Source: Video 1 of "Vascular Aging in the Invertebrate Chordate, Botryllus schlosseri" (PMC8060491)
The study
The authors compare young (4 months) and old (3 years) laboratory-reared, wild-type colonies of the colonial ascidian Botryllus schlosseri. The individuals of a colony (zooids) share one blood supply through a transparent network of vessels outside their bodies, embedded in a clear extracellular matrix called the tunic. Colonies were filmed at the same stage (B2) of the weekly budding cycle.

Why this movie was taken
It is the young-colony example of a young/old pair of live recordings used to measure vessel diameter and blood flow. No drug treatment or fluorescent marker is described for it; the picture is a single greyscale panel, apparently transmitted light, taken on an inverted microscope with a 20x objective. It covers 1 min. The Methods give 8.55 frames per second, which fits the 513 frames in the file; the caption instead says one image per second. Many frames in the file appear to be duplicates. No clock or scale bar is seen; the Methods give 0.313 µm per pixel for the recordings, but this file may be rescaled.

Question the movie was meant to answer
How does blood move through the vessels of a young colony over one minute, and how wide are the vessels?

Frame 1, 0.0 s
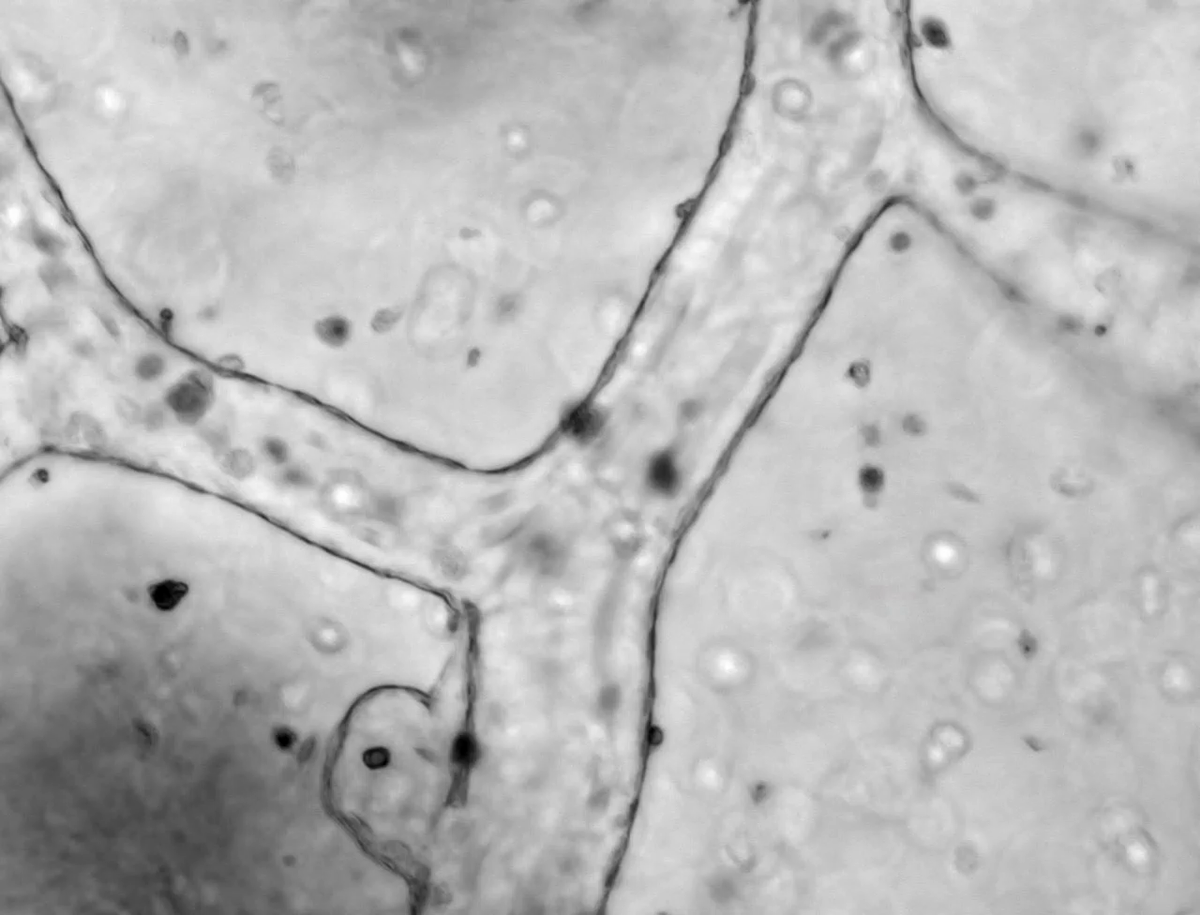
This is a branching stretch of the blood system shared by the zooids of a *Botryllus* colony. From other work, each tube is a single layer of ectodermal epithelium with its basal lamina lining the lumen, so it has no true endothelium [PMC3988187]. Tubular, peristaltic hearts drive tunicate blood and periodically reverse their beat [PMC5160921], and the vessels and the ampullae at the colony edge also contract slowly [PMC9720745]. The recording tests how hemocytes travel through a young network and how wide its vessels are.

Here the vessels are open and carrying blood. Thin, continuous walls enclose broad lumens, many blood cells across; if the file keeps the published scale, about 40 µm in the side branch, 50 µm in the limb above the junction and 56 µm in the limb below it. Hemocytes of varied size and density, some darkly pigmented, fill the branches. Cells drawn out along the vessel axis at the central junction and in the limbs above and below it suggest flow during the exposure, whereas rounder cells in the side branch suggest slower movement there. One frame cannot give direction. A few dark cells touch the walls and may be adherent. A rounded pouch beside the lower vessel, probably a side-branch or blind outpocketing, holds a sharply outlined cell, perhaps sheltered from the stream. Cells scattered outside the vessels are probably mostly tunic cells.

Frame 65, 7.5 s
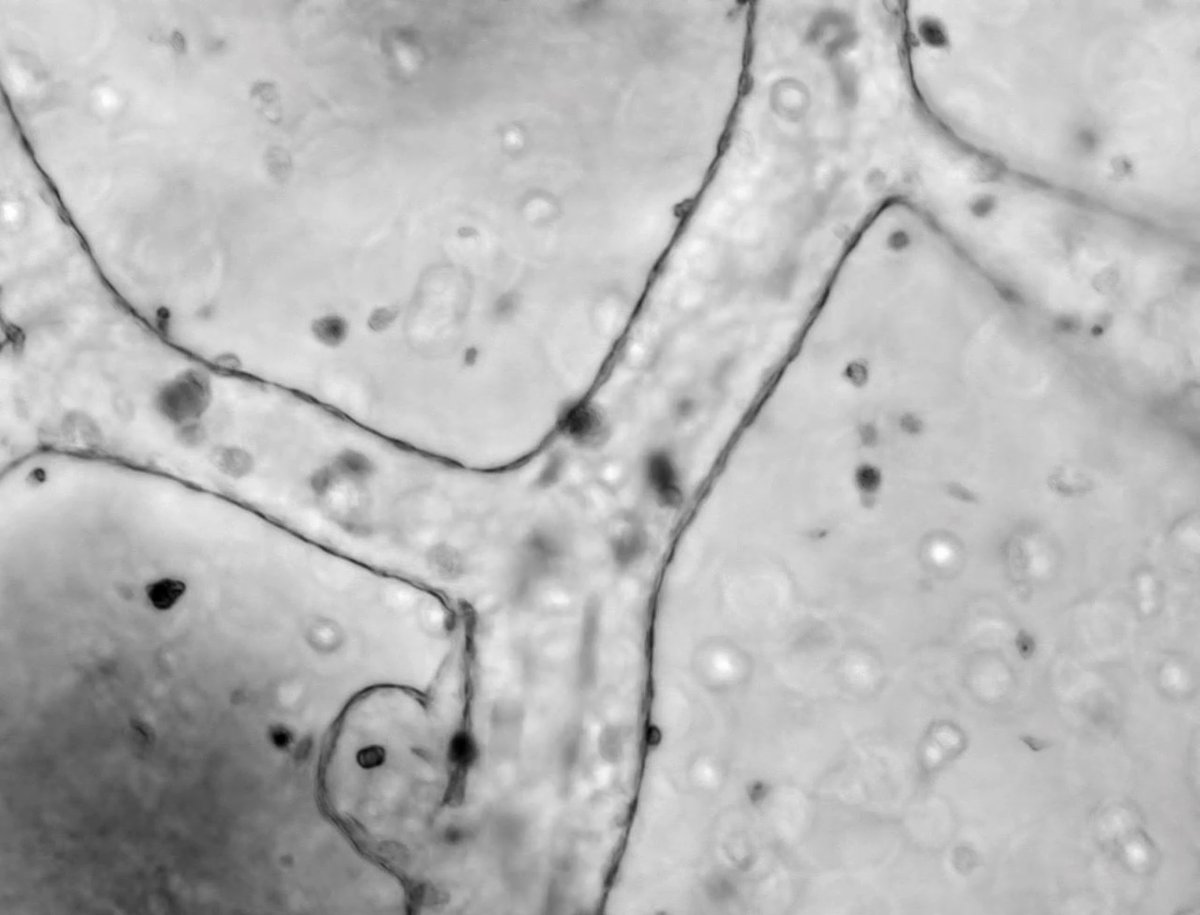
Blood runs up through the young network: the lower limb and the side branch both feed the junction, and the upper limb carries their blood away. On the published scale, hemocytes climb the lower limb at roughly 100–120 µm/s, slowing toward 60–100 µm/s near 5–6 s, when they look compact, and quickening again by 7.5 s. They leave through the upper limb at about 120–200 µm/s or more. Side-branch cells advance at only about 5–60 µm/s, so this branch is the minor input. Its speed rises and falls about every 0.7 s, as expected from a beating zooid heart, and the side branch holds fewer cells by 7.5 s.

A second population stays put: the large cell in the side branch, the dark cells at the junction and several paler ones. They are probably adherent to the epithelium, perhaps on its upper or lower face, so the dark junction cells' shape is not evidence of flow.

The pouch cell also stays, turning slightly at most, consistent with shelter from the stream. Vessel widths change by less than about 0.5 µm in the three vessels at the junction, so nothing here suggests that local constriction drives the variation.

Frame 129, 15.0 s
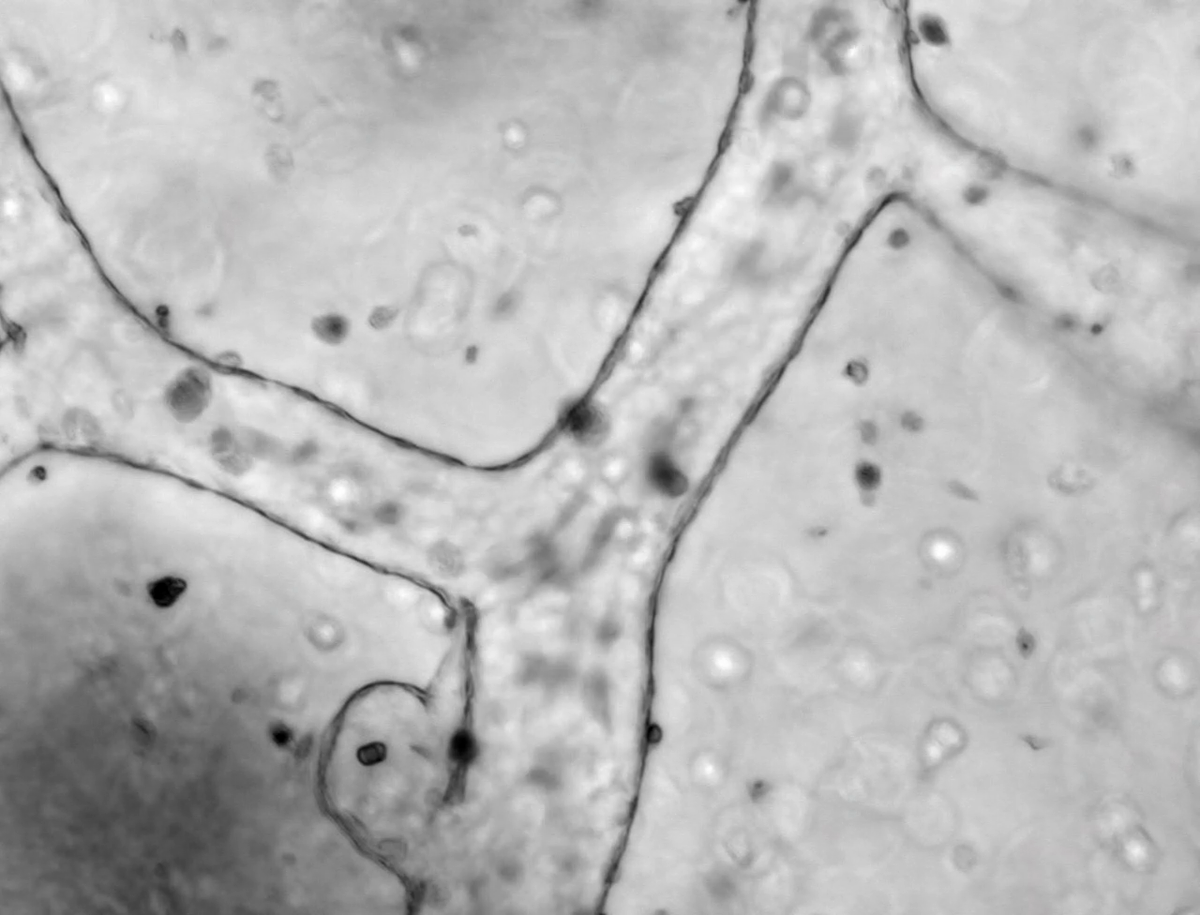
Blood reverses through the whole junction and then turns back. From about 7.7 s hemocytes in the lower limb halt and run the other way, so the upper limb becomes the supply and the lower limb the outlet, while the side branch takes in blood at up to about 70 µm/s on the published scale before idling by 9 s. Main-limb cells smear into streaks at about 200 µm/s or more, easing to about 100 µm/s by 10.7 s. The compact cells at 11.2 s mark the turning point. From about 11.6 s blood climbs again, reaching about 100 µm/s in the upper limb and 50–140 µm/s in the lower limb, with the side branch feeding in.

The tunic and its cells jerk together by about 1–2 µm as the reversal starts, and shift partly back near 11.6 s, while vessel widths change by less than 1 µm. A contraction and relaxation elsewhere in the colony, perhaps of zooids outside this view, probably pushed the blood. Tunicate hearts typically reverse only every one to three minutes [PMC5160921], so one heart reversing twice in 4 s is less likely.

Pale rounded hemocytes cluster at the tip of the wall spur by 10.2 s, where the pouch seems to open into the lower limb, then slide up the spur toward the junction from about 12.5 s. The pouch cell stays put.

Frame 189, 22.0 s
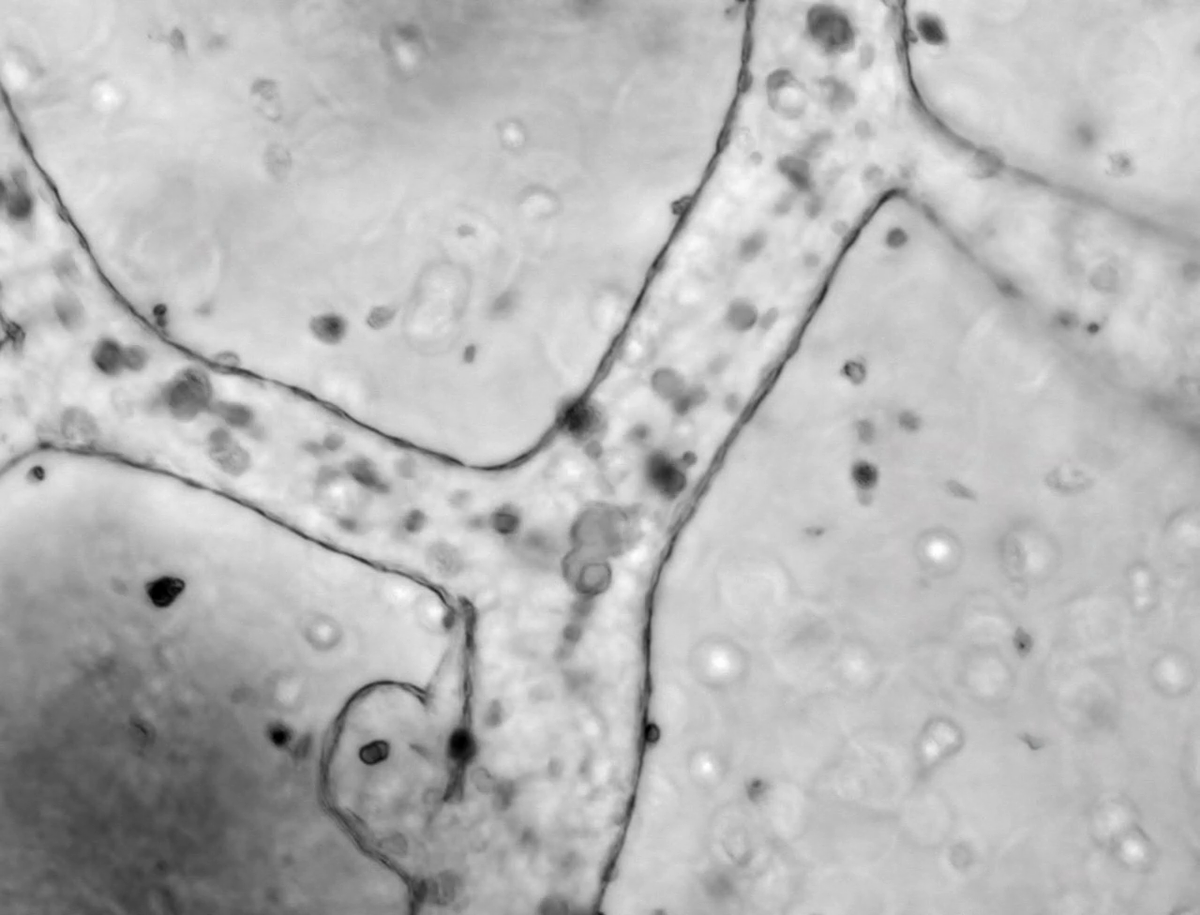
Blood climbs until about 20.8 s, then the main stream stalls while the side branch keeps delivering. Until then hemocytes travel at roughly 50–130 µm/s in the lower limb and 70–150 µm/s in the upper limb on the published scale, rising and falling about every 0.7 s; the pronounced streaking near 17.3 s is one such peak. From 21.2 s cells in the lower limb slip backward at up to about 45 µm/s and those in the upper limb rock back and forth, whereas side-branch cells still advance at about 25–45 µm/s. So the sharp outlines at 22 s mark a stalled main stream, not a stopped network. No clear jerk of the tunic goes with it and the lower limb has narrowed by less than 1 µm since the start, so a loss of driving pressure is more likely than constriction or a squeeze of the colony.

A cluster of large, pale, rounded cells climbs the lower limb and reaches the junction by 20.9 s, then stops and slips back slightly, resolving into several touching cells with smaller ones strung behind. It is probably a loose hemocyte aggregate stranded as the stream stalled, though brief adhesion is possible.

The side branch now carries more hemocytes. Its large cell, the dark junction cells and the pouch cell stay put, supporting adhesion or shelter.

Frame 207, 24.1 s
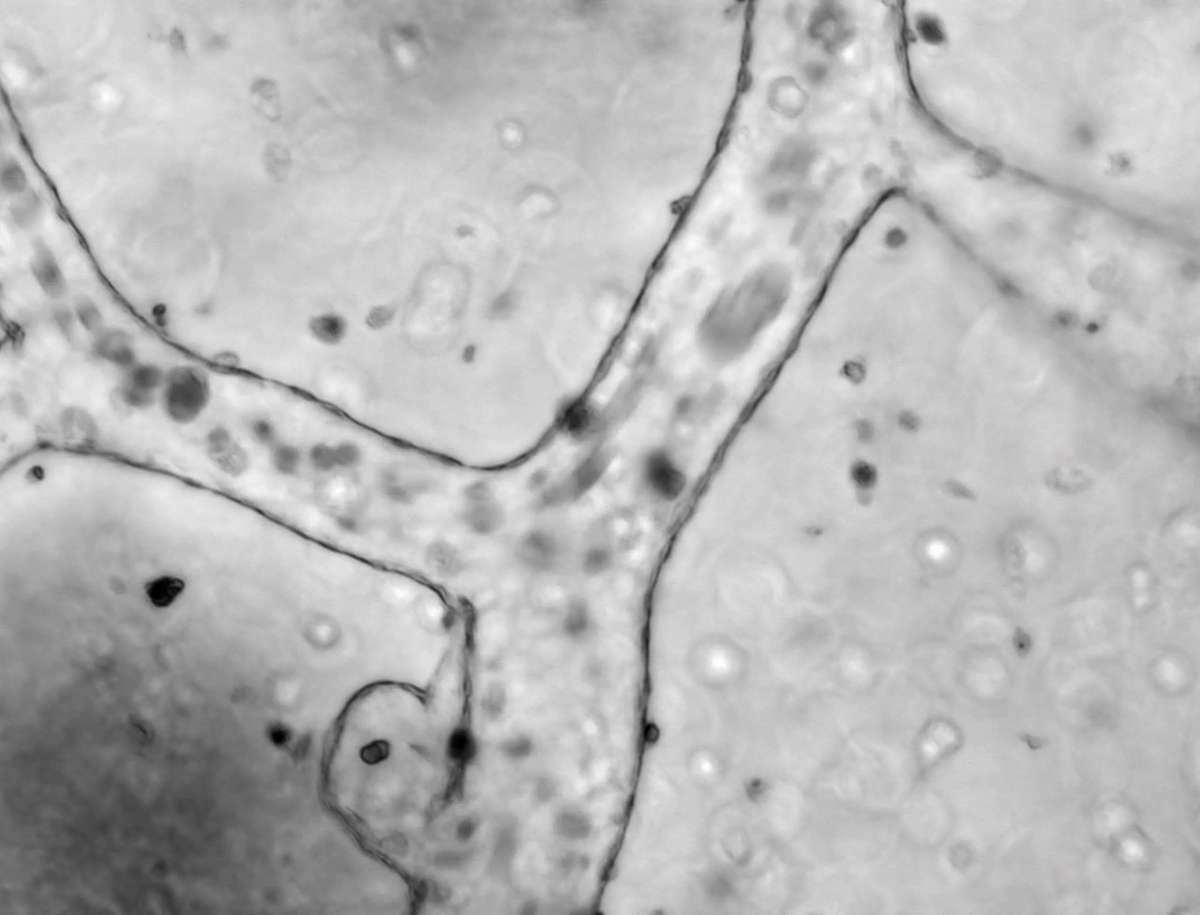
Blood restarts after the stall in the direction it had before: the side branch and, more slowly, the lower limb feed the junction, and blood leaves through the limb above. The aggregate and nearby cells first slip back very slightly by 22.4 s, while side-branch hemocytes advance toward the junction at about 40 µm/s on the published scale. The aggregate then accelerates from about 23.1 s and travels up the limb at very roughly 70–100 µm/s. Hemocytes streak from the side branch around the bend, whereas the lower limb only creeps at first, climbing at about 15–40 µm/s from 23.2 s.

The recovery builds over several beats rather than one, so pumping probably regained its strength gradually. Because the side branch leads and the lower limb lags, the two inputs are probably driven by partly separate pressure sources.

The aggregate leaves as one mass, so its cells cohere but were not firmly anchored; stranding explains its pause best. It crosses the dark junction cell without displacing it, so that cell probably adheres at a different depth. Vessel widths remain steady within about 1 µm.

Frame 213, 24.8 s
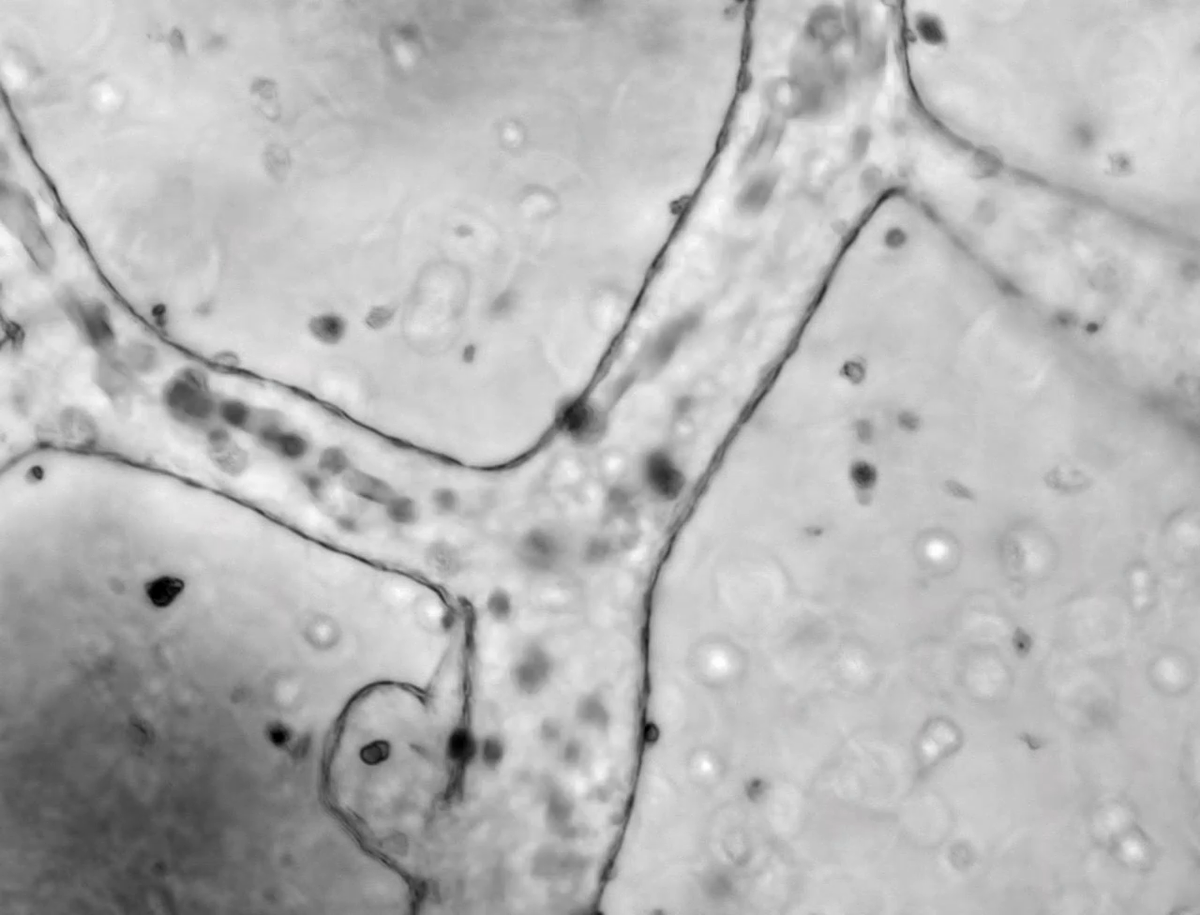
Blood from the side branch and the lower limb converges at the junction and leaves through the upper limb, now faster. Hemocytes beside the wall spur and in the lower limb's lumen climb steadily toward the junction, mostly at about 30–60 µm/s with a peak near 80 µm/s at 24.7 s, if the published scale holds. The upper limb carries the combined flow, and the aggregate travels at about 100 µm/s, faster than at restart, so the drive has kept building.

At the upper fork the aggregate becomes lobed, then elongates and continues up the main limb rather than turning into the oblique branch. It probably deforms or tumbles as the stream divides; it ends overlapping other cells, so whether it stays intact is uncertain.

Side-branch hemocytes file past the large cell there without dislodging it. The dark junction cells also hold, supporting adhesion even as flow strengthens. Vessel widths remain steady.

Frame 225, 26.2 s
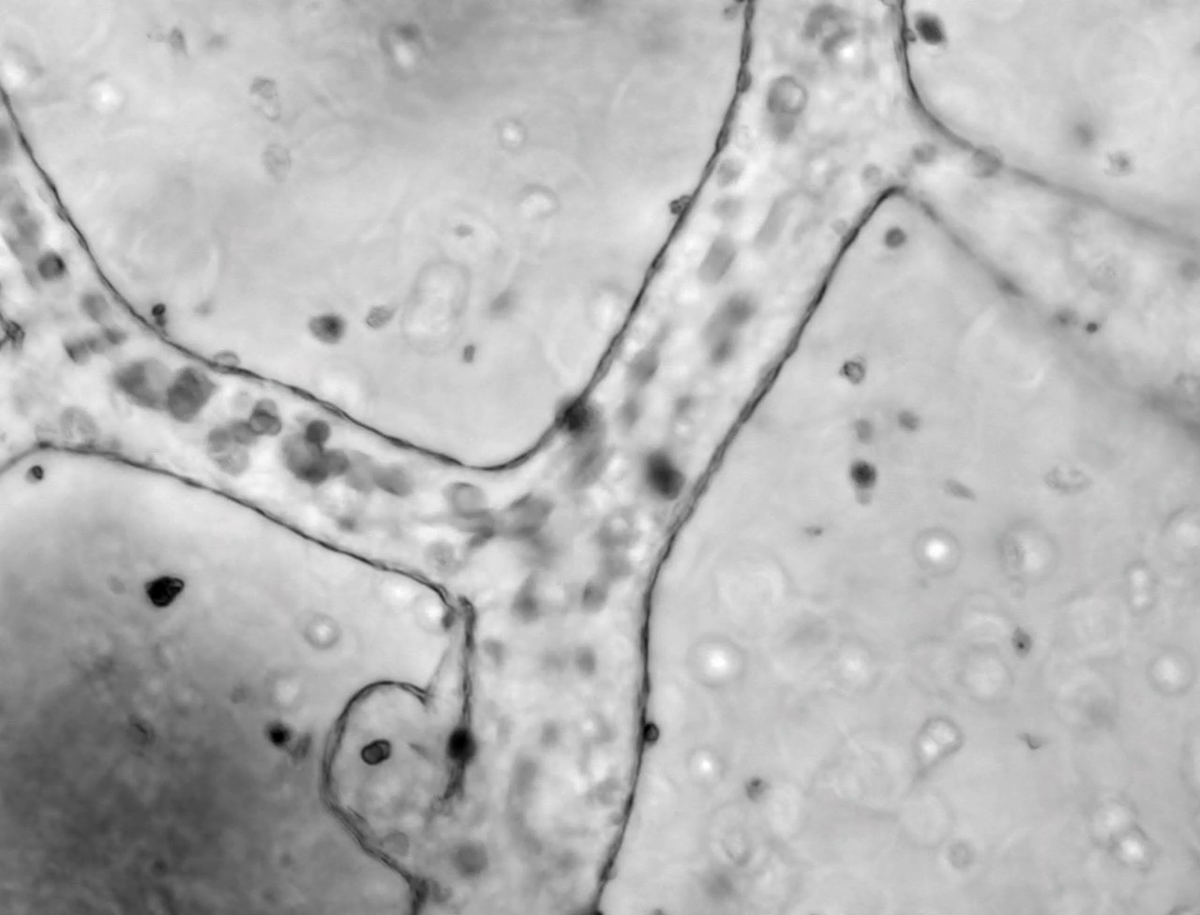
Blood still converges on the junction and leaves through the upper limb, with the side branch delivering in regular beats. Its hemocytes surge to about 80–95 µm/s near 25.2 and 26.0 s on the published scale and drop to about 40 µm/s near 25.6 and 26.3 s, so the streaks at the bend are beat peaks and the compact cells at 26.2 s mark the way into a trough, not a fading supply. The lower limb beats too, but nearly in opposition: it is slowest, under about 20 µm/s, near 25.9–26.0 s when the side branch peaks, and fastest, near 60 µm/s, around 25.4 s. Two streams sharing one outlet, or pressure waves arriving by routes of different length, could produce this alternation.

A dark cluster in the side branch creeps toward the junction at only about 10 µm/s while neighbours stream past. A slow layer near the wall or brief contact with the epithelium would explain that; a hemocyte beside the spur is also slower than those in mid-lumen, as viscous drag predicts.

The aggregate is no longer recognisable at the upper fork and has probably moved on; two rounded cells there stay put, so the overlap noted earlier included probably adherent cells. The long-term stationary cells hold, and vessel widths remain steady.

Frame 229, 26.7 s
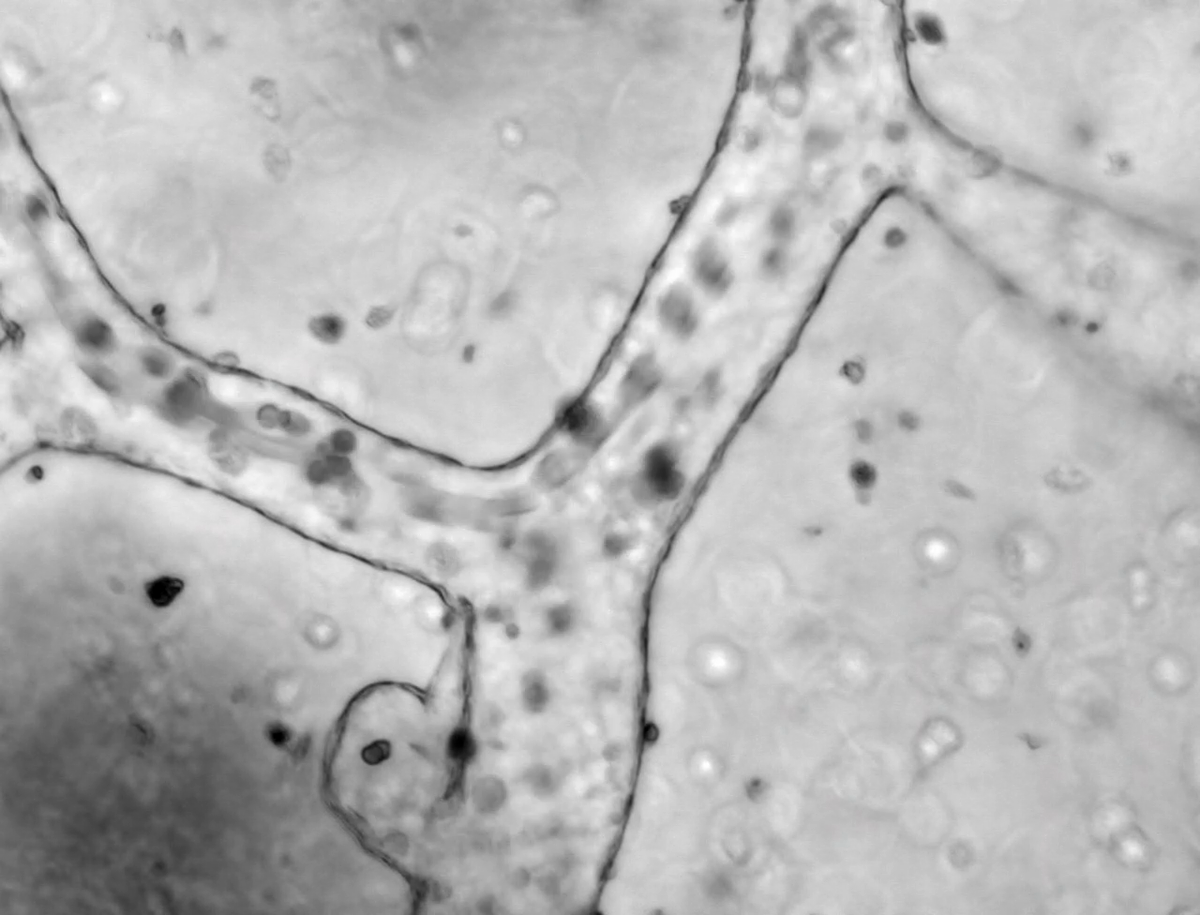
Blood supply to the junction swings from the lower limb to the side branch within one beat. The lower limb peaks first, with mid-lumen hemocytes climbing at about 60 µm/s between 26.3 and 26.5 s on the published scale, while side-branch cells are still compact and move at about 40 µm/s. Side-branch cells then speed up to about 75–85 µm/s and streak around the bend by 26.7 s, just as the lower limb nearly stops. So the two inputs alternate rather than strengthen together, which argues against a single rise in pressure shared by both, and for two drives, or one drive arriving by different routes. Vessel widths stay steady.

The dark side-branch cluster quickens only from about 10 to 20 µm/s while neighbours ahead of it stream away, supporting a slow near-wall layer or transient contact with the epithelium. Another hemocyte overlaps the branch's large stationary cell without dislodging it, and the dark junction cells and pouch cell also stay put.

